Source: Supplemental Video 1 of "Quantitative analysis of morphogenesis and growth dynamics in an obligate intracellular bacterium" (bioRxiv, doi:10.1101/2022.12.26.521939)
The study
The authors develop imaging methods to measure the shape, cell division and population growth of Rickettsia parkeri, a bacterium that grows only inside host cells, here in cultured epithelial cells.

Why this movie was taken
It belongs to an imaging-based growth assay. A549 human lung epithelial cells were infected with R. parkeri making cytoplasmic GFPuv; the methods say imaging began 24 h after infection, in a plate reader (20× objective, 33 °C, 5% CO2). This is the phase-contrast channel only, one grey panel; the GFP channel is a separate movie, so no fluorescent marker is shown. No drug treatment is mentioned. The methods describe focus-stacked, stitched images every 3 h for about 55 h, but the printed clock (h:min:s) runs from 0:00:00 to 96:00:34, so the interval for this file is unsure; some frames are repeats. Scale bar 100 µm.

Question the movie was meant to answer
How does a culture of host cells infected with R. parkeri look over the imaging period, alongside the fluorescence used to follow the bacteria?

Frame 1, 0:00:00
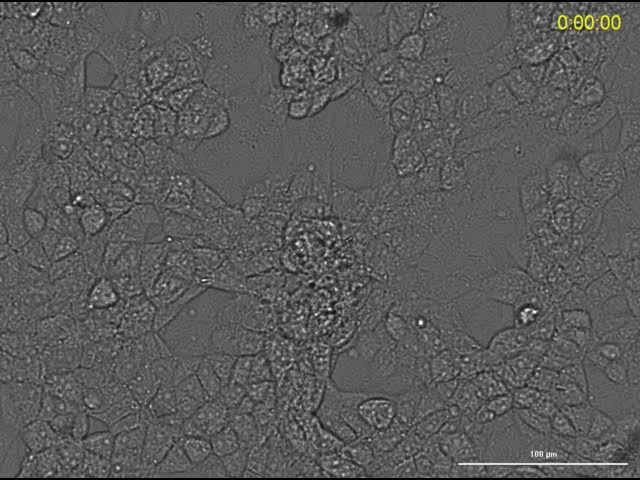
A549 cells, an epithelial line from human lung, form the living habitat of *Rickettsia parkeri*, which cannot multiply outside a host cell. From other work, the bacterium induces its own uptake, escapes the vacuole and divides in the cytosol, drawing on host metabolites. It also polymerises host actin to move and pushes through cell junctions into neighbours, so infection can spread without lysing each host. Bacterial growth therefore depends on how long the epithelial cells survive and stay in contact, and this channel follows that host side.

At the start, roughly 24 h after infection by the methods, the host population looks largely intact. Most cells are spread and attached, packed edge to edge as polygons with granular cytoplasm, and their borders give neighbour-to-neighbour routes the bacteria could use. The sheet is not complete: smooth, apparently cell-free gaps leave room for cells to spread or divide into, and in the central and upper clusters the cells seem to pile up in thick, rough mounds. Only a few compact, highly refractile bodies stand out, probably dying cells or debris, so there is no widespread host death yet. Individual bacteria cannot be identified here, so this frame cannot show which cells are infected.

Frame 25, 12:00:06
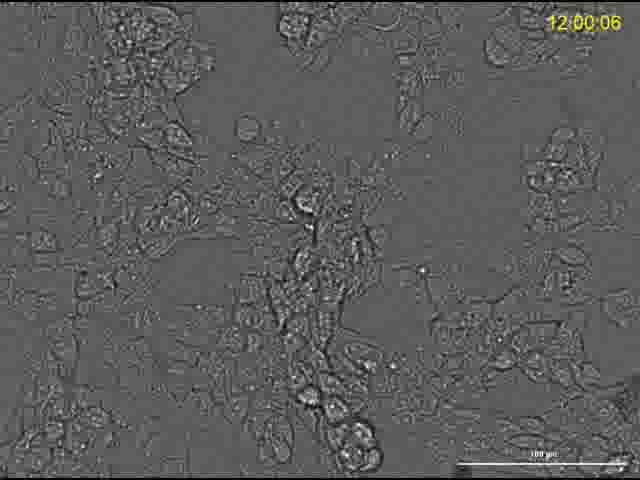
The host sheet survives these 12 hours and reorganises only locally, so *R. parkeri* still has mostly attached, touching cells to grow in. Between 3 and 9 h the epithelial cells keep their polygonal borders, and the main gaps on either side of the central mound do not close. The right-hand gap is not empty, however: flat cells line its lower border and thin, barely visible cell edges reach across it, so spread cells already occupy part of that space. The mound itself loosens into a narrower strand with stretched edges, probably as cells pull on each other and migrate.

Bright, rounded cells sit along the strand's lower end by 6 h, and a pale, round cell appears beside the upper gap at 9 h. Rounding can mean mitosis, but a similar cell there at 12 h makes detachment or early death plausible; infection cannot be assigned as the cause. The lower rounded cluster entered with a field shift of about 40 µm after the start. The sheet's patchy look at 12 h is mostly compression, not evidence of lysis.

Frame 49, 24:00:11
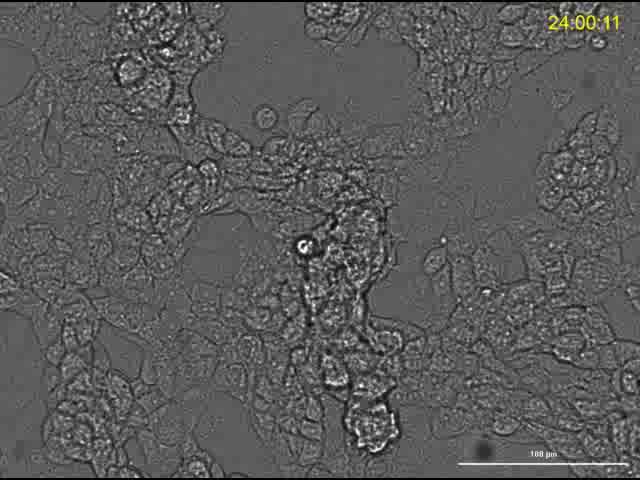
The host sheet stays attached through 24 h and draws its central cells back into a thick mound, reversing the earlier loosening. The strand builds up between 18 and 24 h, ending broad with a sharp dark margin, probably because cells contract and pile onto one another where they grip neighbours better than plastic; division may add to it. The lower rounded cluster also compacts, its edge turning ragged. The sheet away from the mound changes little: a flat cell on the lower border of the right-hand gap, with the small bright dot beside it, holds nearly the same place as at 9 h, and the upper gap stays open. There is thus no sign that spreading or proliferation is filling the gaps.

Death remains local. A lumpy, refractile cell at the mound's left edge at 18 h shrinks to a small bright body by 21 h and persists, which fits apoptosis or extrusion. The pale round cell by the upper gap has lasted about 15 h, too long for normal mitosis, so it is probably a poorly attached or dying cell. *R. parkeri* therefore still has abundant connected hosts, though the clearer texture at 24 h is sharper compression, not bacterial load.

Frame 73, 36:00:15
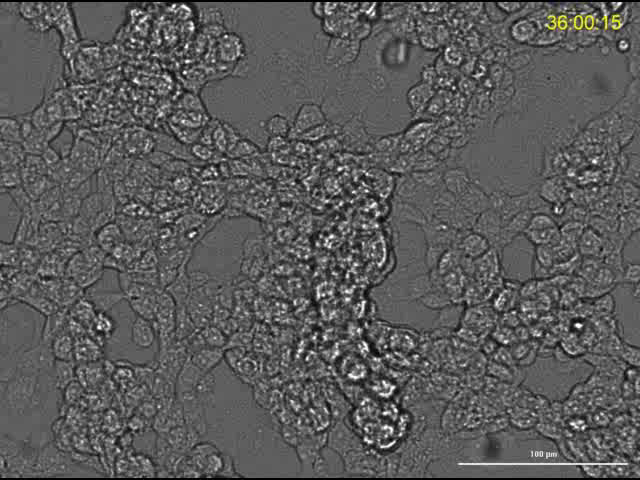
The A549 cells are pulling together into thicker clusters joined by cell bridges, so the continuous sheet is becoming an open network, most clearly between 30 and 36 h. Gaps with concave, taut edges sharpen or open within the left and right sides of the sheet. A narrow bridge links the upper-right cluster to the central mound. Cells probably contract and hold their neighbours more firmly than the plastic, though sharper focus exaggerates the new texture. Not every cell retracts: thin, flat cells or lamellae still lie within the right-hand gap, as they did in the first hours, so some hosts keep their grip on the plastic.

Widespread lysis is not evident. The refractile body on the mound disappears between 27 and 30 h, probably shed, while a few bright bodies appear elsewhere by 36 h. The round cell beside the upper gap seems to persist next to the sheet, so dying now looks less likely than weak spreading. *R. parkeri* could be weakening host adhesion, but without an uninfected control, crowding or culture conditions explain this equally well. Remaining contacts still offer spread routes.

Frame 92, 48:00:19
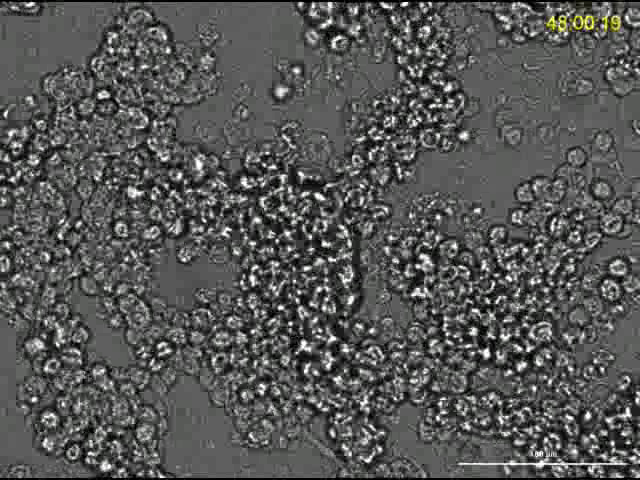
The A549 layer is failing: spread, joined cells round up into small separate bodies across almost the whole field, the strongest host change so far. At 39 h most cells are still flat. By 42 h rounding is clear along the upper-right bridge, the mound and the lower-right clusters, while the left side still holds flat cells; the change is steepest between 45 and 48 h. By 48 h polygonal borders are mostly gone, with beaded masses of refractile cells and loose round cells where thin sheet lay.

Rounding implies lost adhesion and collapsed cell tension, and its extent makes mass death likely, though no death marker is present and some rounded cells may still be intact. A pale sphere swells into the left-central gap at 42 h; by 45 h it is gone and small granular fragments lie in the gap, consistent with a ballooned cell or bleb bursting. Heavy *R. parkeri* load, about 72 h after infection by the methods, is a plausible cause: in the companion GFP movie of the same infection, a wider field, fluorescence climbs steadily from 36 to 48 h as the hosts round up. Without an uninfected control, exhausted medium or culture stress remain possible. Rounding therefore has not yet halted accumulation of bacterial GFP, although the contacts needed for spread are being lost. Compression exaggerates the speckling, not the rounding.

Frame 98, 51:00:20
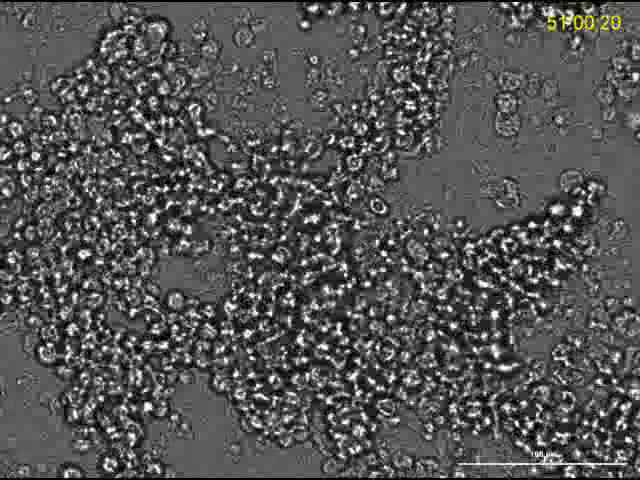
Rounding now extends to nearly the whole A549 population, and the layer, probably dying, behaves less like a tissue and more like loosely held, clumped cells. The left-hand areas that still showed pale, broader cells at 48 h are now densely packed with small refractile bodies, as expected if the last spread cells have lost adhesion and shrunk.

The clumps also change place. Cells fill the narrow cleft beside the central mound, the right-hand mass forms a tongue along its gap, and many loose cells there are displaced or gone. Because the left-central gap stays put and no patch of the layer keeps its arrangement of cells, this is not simply a field shift; weakly anchored cells probably slump, drift or still contract in places. Faint, granular round bodies now lie in the upper and right-hand gaps, possibly lysed cell remnants, though defocus could also make them pale.

Few spread hosts are left, but *R. parkeri* is not obviously stalled: the companion GFP movie brightens further between 48 and 51 h. Many rounded cells may therefore still hold living bacteria, though phase contrast cannot show whether any have escaped.

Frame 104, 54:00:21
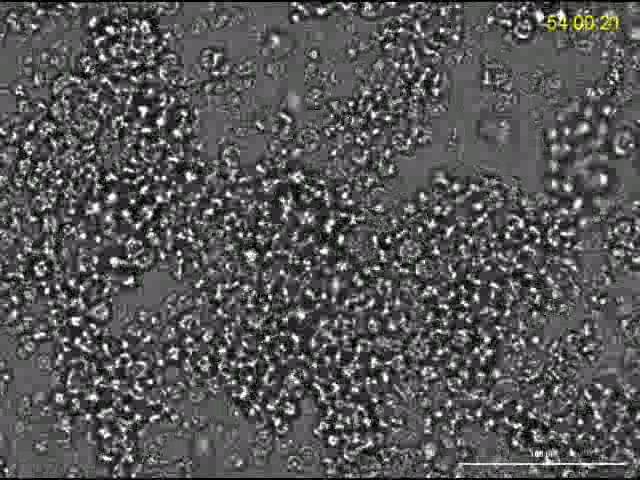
The A549 layer, probably dying, is now breaking loose from its substrate and is rearranged throughout: the clumps change outline, and almost no patch keeps the pattern of cells it had at 51 h. The right-hand tongue is gone, replaced by a broad mass bulging into the gap above it. Cells also occupy the formerly clear space at the upper left, and the left-central gap narrows and moves sideways. Some small bodies in the upper gap stay almost in place, so loosened cells are probably sliding or tumbling past one another over the plastic rather than the field moving.

A cluster of blurred, rounded cells appears at the right edge, and single blurred bodies lie over the gaps; these are probably detached cells above the focal plane. A pale, ring-like body is already present beside the upper gap, possibly a swollen cell or bleb. The upper-right bridge becomes thinner and paler, and granular bodies dot the gaps, fitting ongoing shedding and disintegration, though heavier compression obscures individual cells.

Such detachment could carry *R. parkeri* away inside hosts or spill it into the medium, but neither fate is visible here. The companion GFP movie still brightens up to this time, so bacterial GFP accumulates through the collapse.

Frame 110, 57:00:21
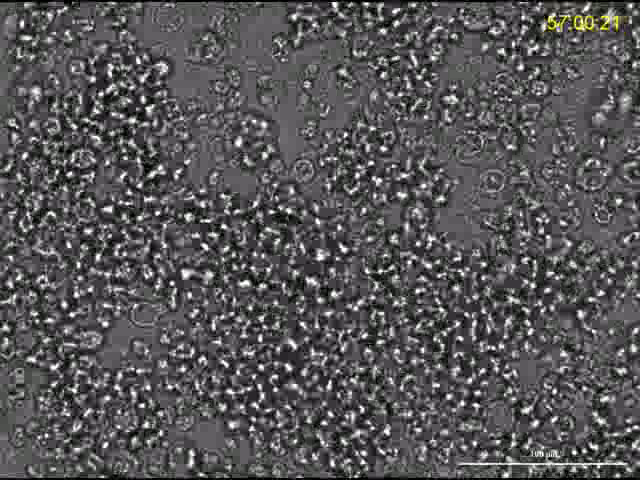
The A549 layer, dead or dying, is now loosening and probably beginning to break down, with more thin-walled remnants beside the compact, refractile cells. Large, pale, ring-like bodies stand out in the right-hand gaps and at the edge of the left-central gap, and the one beside the upper gap holds its place. They fit swollen cells or blebs that have lost dense cytoplasm, as in secondary necrosis, though defocused cells could look similar.

The right-hand mass loses its sharp bulging margin, and most of the blurred cluster at the right edge is gone. Faint granular bodies now occupy that region, so the floating cells probably drifted away or settled. The left clump, central mass and left-central gap all sit about 18 µm lower by the same amount, so this is a field shift and not clump sliding. Beyond it, some patches of the central mass and upper aggregate now keep their arrangement, an early sign that the layer is settling.

If membranes are rupturing, *R. parkeri* could be released into the medium, where it cannot multiply, but no bacteria are resolved here.

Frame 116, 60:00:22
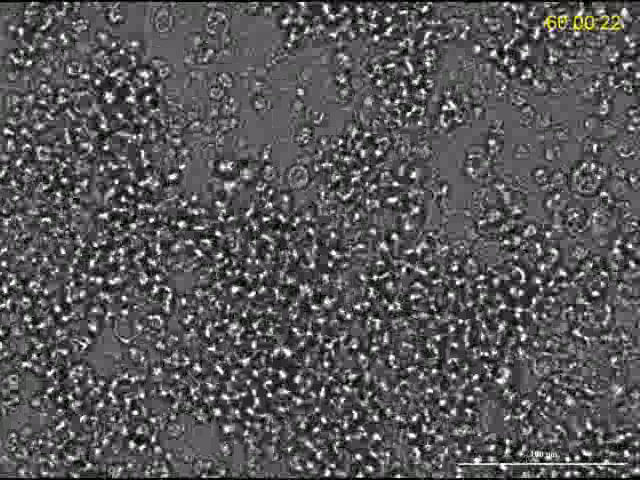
The A549 layer is now mostly past the rounding phase and is coming apart passively: few spread cells are left to round up, and the visible change is probably dead material being shed or shifted, although no death marker is present. The upper-right region loses many of its faint granular bodies, so its gaps merge into a broader clearing, and the blurred cells at the right edge are gone, probably carried off or settled. Refractile cells now gather above that clearing. The small clump in the upper gap slumps 15 to 20 µm toward the central mass, well beyond a field shift of about 5 µm, as expected for cells held to one another more than to the plastic.

Several pale, ring-like bodies persist close to their earlier places, including those beside the upper and left-central gaps. Their survival for 3 h favours swollen, settled remnants over floating cells or brief blebs, though focus still limits that reading. Dense, compact cells remain abundant, so rupture is incomplete and some *R. parkeri* may still be enclosed in rounded hosts, with little prospect of further growth.

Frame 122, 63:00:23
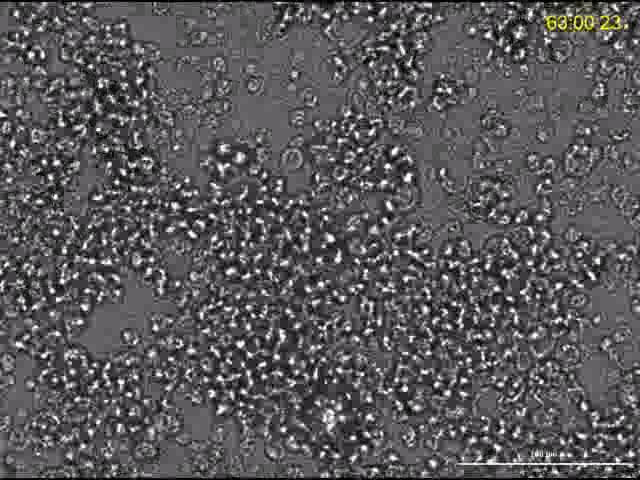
The A549 remains keep thinning, and bare substrate now opens inside the clumps as well as around them. The left-central gap widens severalfold as loose cells along its margin and the large ring-like body at its upper edge disappear, a paler cleft splits the left-hand clump, and a new clearing appears near the right edge. Cells, probably dead, have likely lost their last grip on the plastic and drift off or slide into neighbouring aggregates. Living contraction is unlikely in so rounded a population. A bright, clumped group appears low in the central mass, possibly cells heaped on one another or detached material settled on top.

Much of the displacement is not biological: the small upper clump, its neighbouring ring-like body and the swollen bodies at right all move together by about 11 µm, as in a field shift. The upper clump therefore rests where it slumped.

The ring-like bodies beside the upper clump and at right last another 3 h, supporting settled, swollen remnants, while the loss of the one at the left-central gap shows that some still detach or rupture. Compact refractile cells still dominate, so disintegration is slow, and whether *R. parkeri* survives inside them cannot be seen.

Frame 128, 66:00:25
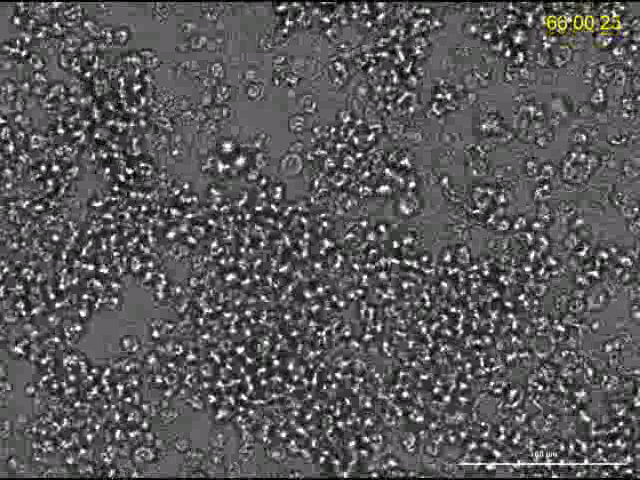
The A549 layer, rounded and probably dead, has mostly settled, and what still changes is loose material at its surface and margins. The left-central gap, the small upper clump and its neighbouring ring-like body keep nearly the same arrangement, so most of the remains still rest on the plastic, held by residual adhesion or simply by weight.

The bright group low in the central mass is gone, which favours loosely settled, detached material over cells firmly heaped there. The cleft between the upper clump and the central mass widens as refractile cells leave its edge. Granular bodies partly refill the clearing near the right edge, so that clearing was not simply progressive loss: debris is redistributed as well as shed. New pale bodies in the upper and upper-right gaps are probably drifting or swollen remnants; one is blurred, as expected above the focal plane.

No spread cells visibly recover, so new habitat for *R. parkeri* is unlikely, though bacterial survival remains unseen.

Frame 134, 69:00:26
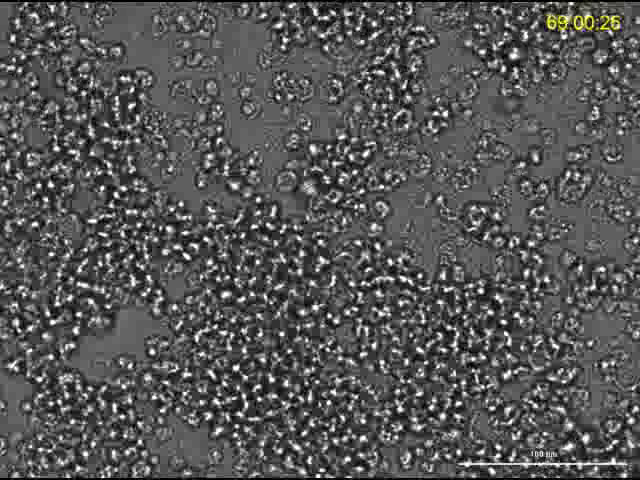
The A549 layer, probably dead, stays mostly in place, and its aggregates keep losing cells at their exposed edges. The left-central gap, the ring-like body near the upper clump and the lumpy swollen cluster at the right all move together, so most of the apparent downward motion is a field shift.

Beyond that shift, the aggregate above the central mass thins on the side facing the right-hand gap, which opens into a broader clearing. The small upper clump loses its bright heap and becomes a looser string of refractile cells. Weak adhesion between dead cells is probably giving way, with slight fluid motion enough to carry them off. A bright, blurred body now lies beside the ring-like body, probably detached material above the focal plane.

That ring-like body has persisted since 54 h, which strengthens the settled-remnant reading. Compact cells still fill the main mass, so any *R. parkeri* enclosed there remains hidden, and no spread host reappears.

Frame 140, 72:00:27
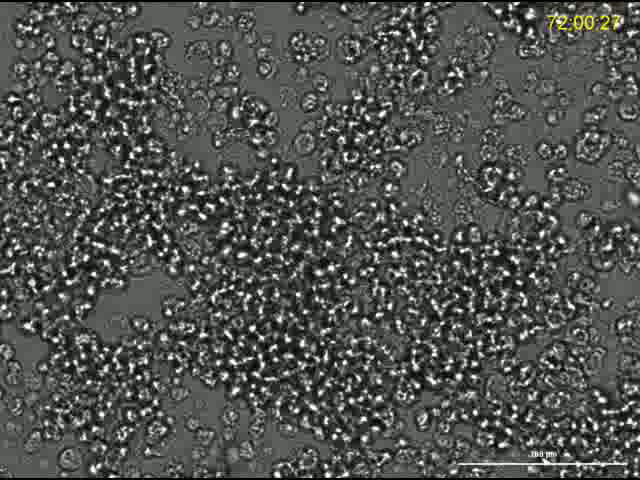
The A549 remains are now close to static: the rounded cells, probably dead, hold their places within the aggregates, and little new shedding or breakdown is visible. The central mass, left-central gap, ring-like body and lumpy swollen cluster all move together, a field shift that also brings granular round bodies into view along the lower edge. Beyond that shift, even a short chain of refractile cells in the central mass keeps its order. Residual cell-cell adhesion, close packing and weight are probably enough to hold them.

Loose material still moves. The bright, blurred body beside the ring-like body is gone, confirming that it was not anchored, while another appears at the right edge. The small upper clump looks compact again, so its loosening at 69 h was partly rearrangement of loose cells, not steady loss.

Clearer granular interiors reflect sharper imaging more than new degradation. Slow disintegration could keep some *R. parkeri* enclosed, but their survival cannot be judged, and no host respreads.

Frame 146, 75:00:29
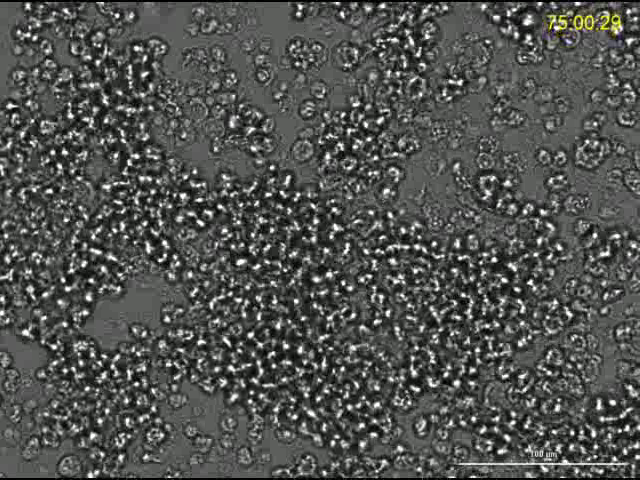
The A549 remains barely change over these 3 h, so the culture, probably dead, now seems close to a mechanical endpoint: cells that were going to come loose have mostly done so, and those left stay packed together. The chain of refractile cells in the central mass keeps its order, and the left-central gap keeps its outline, down to the small cell on its lower margin. The ring-like body and the swollen cluster at right also persist, with only a slight common shift of the field.

The one clear loss is the bright, blurred body at the right edge, which fits detached material drifting above the layer.

Ring-like remnants and compact cells both persist, so further breakdown is slow at this scale, perhaps because dead cells keep much of their crosslinked or condensed protein. No host respreads, so new habitat for *R. parkeri* still looks unlikely. Stable host remains do not show whether the bacteria are alive, dead or already released.

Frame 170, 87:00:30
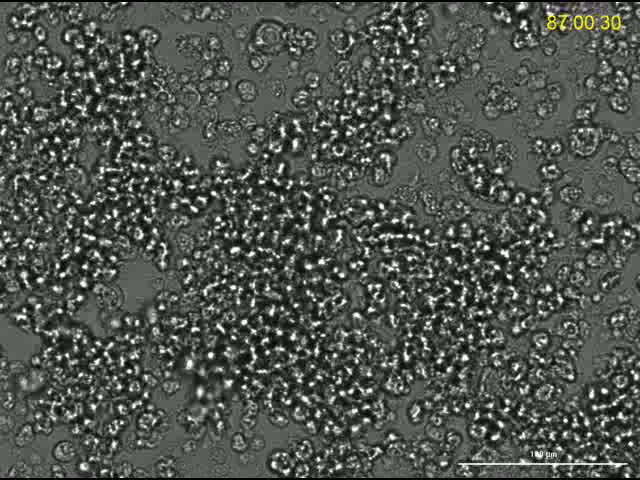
The A549 layer, probably dead, holds almost everywhere, so the near-endpoint reading at 75 h fits most of it, but one loose clump still gives way in an abrupt step. Between 75 and 78 h the small upper clump leaves its place, while a short string of cells along its lower edge stays exactly where it was; a similar dark clump lies beside the left-hand aggregate at 78 h and is gone by 81 h. In the same interval a strip of refractile cells comes to bridge the central mass and the aggregate above, over the spot where the long-lived ring-like body lay, so that body was probably covered or pushed away. A step this quick in rounded cells suggests failed residual adhesion plus fluid motion rather than active migration.

Afterwards change is slower. A granular round body settles in the left-central gap by 81 h and remains, narrowing the open space, while the refractile chain of the central mass keeps order. At 87 h blurred cells lie over the lower left edge of the mass and over the bare patch beside it, probably detached cells drifting above the layer, and a large ring-like body stands in the upper gap, possibly a swollen remnant.

No host respreads; the fate of *R. parkeri* stays unseen.

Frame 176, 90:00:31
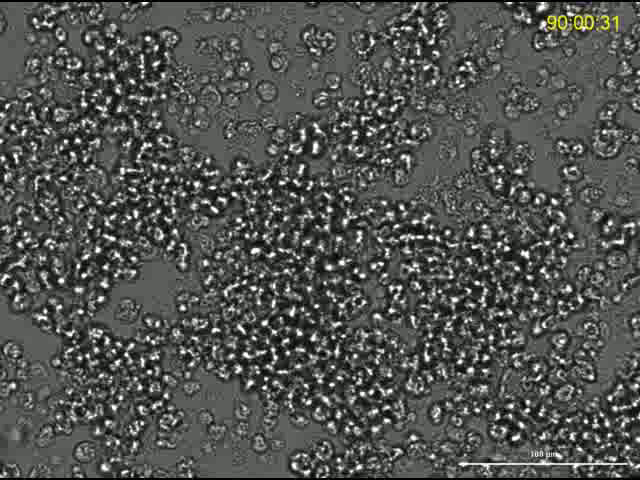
The A549 layer, probably dead, holds its arrangement, and what leaves is material that was drifting over it. Most cells move sideways together in a field shift; beyond that, the central mass keeps its refractile chain and pale clefts. The blurred cells over its lower left edge are gone, and the notch of bare substrate now in view there has the same outline it had before they arrived. They were therefore loose cells passing above the layer, probably on slight fluid motion, and the edge itself lost nothing visible.

The left-central gap looks more open because a blurred body leaves its lower side, while its walls stay the same. The granular body there now sits several micrometres lower relative to those walls and looks smaller, without its pale rim, so it was only weakly settled and may have partly collapsed. The large ring-like body in the upper gap vanishes while the small cluster beside it stays; it ruptured or drifted off. The swollen body at right persists, so such remnants do not all share one fate.

No host respreads. Drifting cells could carry enclosed *R. parkeri* into the medium, but their location and viability remain unseen.

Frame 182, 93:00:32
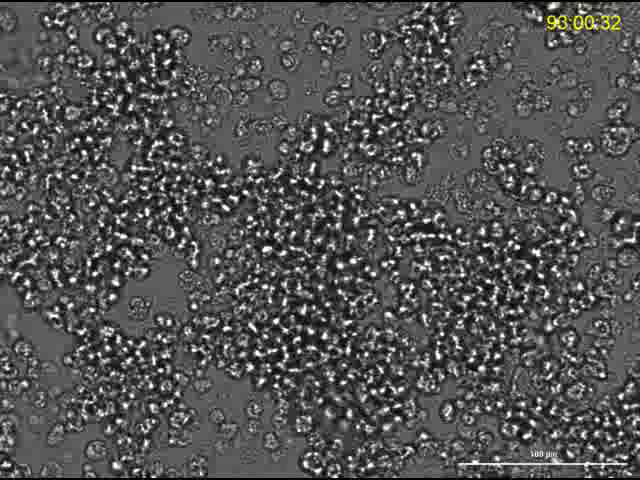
The A549 layer, probably dead, holds together over these 3 h, and its interior hardly rearranges. The refractile chain and pale clefts of the central mass, the left-central gap and the swollen body at right all move sideways together, so nearly all the apparent motion is a field shift. The granular body in the left-central gap now keeps its place relative to the gap's walls, so it has enough residual adhesion or weight to stay put after its earlier displacement, and a second granular body now lies at the gap's upper right.

The main local change is along the lower margin of the central mass, where several cells become blurred and bright while their neighbours stay sharp. Loose cells drifting over the mass would explain this, as the blurred cells at 87 h came and went without changing the edge beneath them; partial lifting of the margin cannot be excluded from this frame alone.

No host respreads. Compact remains could still enclose *R. parkeri*, but bacterial survival or release cannot be judged here.

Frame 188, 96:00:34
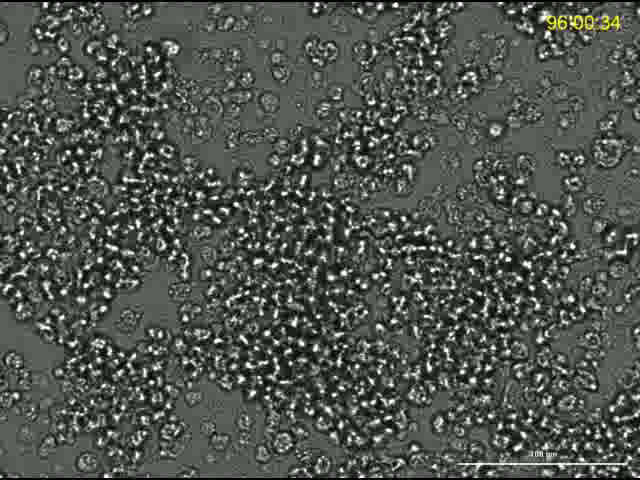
The A549 layer, probably dead, ends the movie as a mostly stable deposit, with only loose material still moving. The central mass, its refractile chain, the left-central gap with its granular body and the swollen body at right all keep their arrangement within a common field shift.

The blurred cells along the lower margin of the central mass are gone, but sharp, compact cells remain there and no notch opens. This supports drifting cells that lay over the mass rather than an edge giving way. A bright round body appears in the upper-right gap, probably another detached cell passing or settling.

At about 120 h after infection by the methods, no spread host has returned since the layer collapsed between 39 and 51 h. *R. parkeri* has therefore probably lost its habitat here. In the companion GFP movie fluorescence stopped rising at about 54 to 57 h and stayed only slightly lower up to its last time point at about 93 h, so late signal probably reports retained GFPuv rather than growth. Without an uninfected control, this channel cannot show that infection caused the collapse.

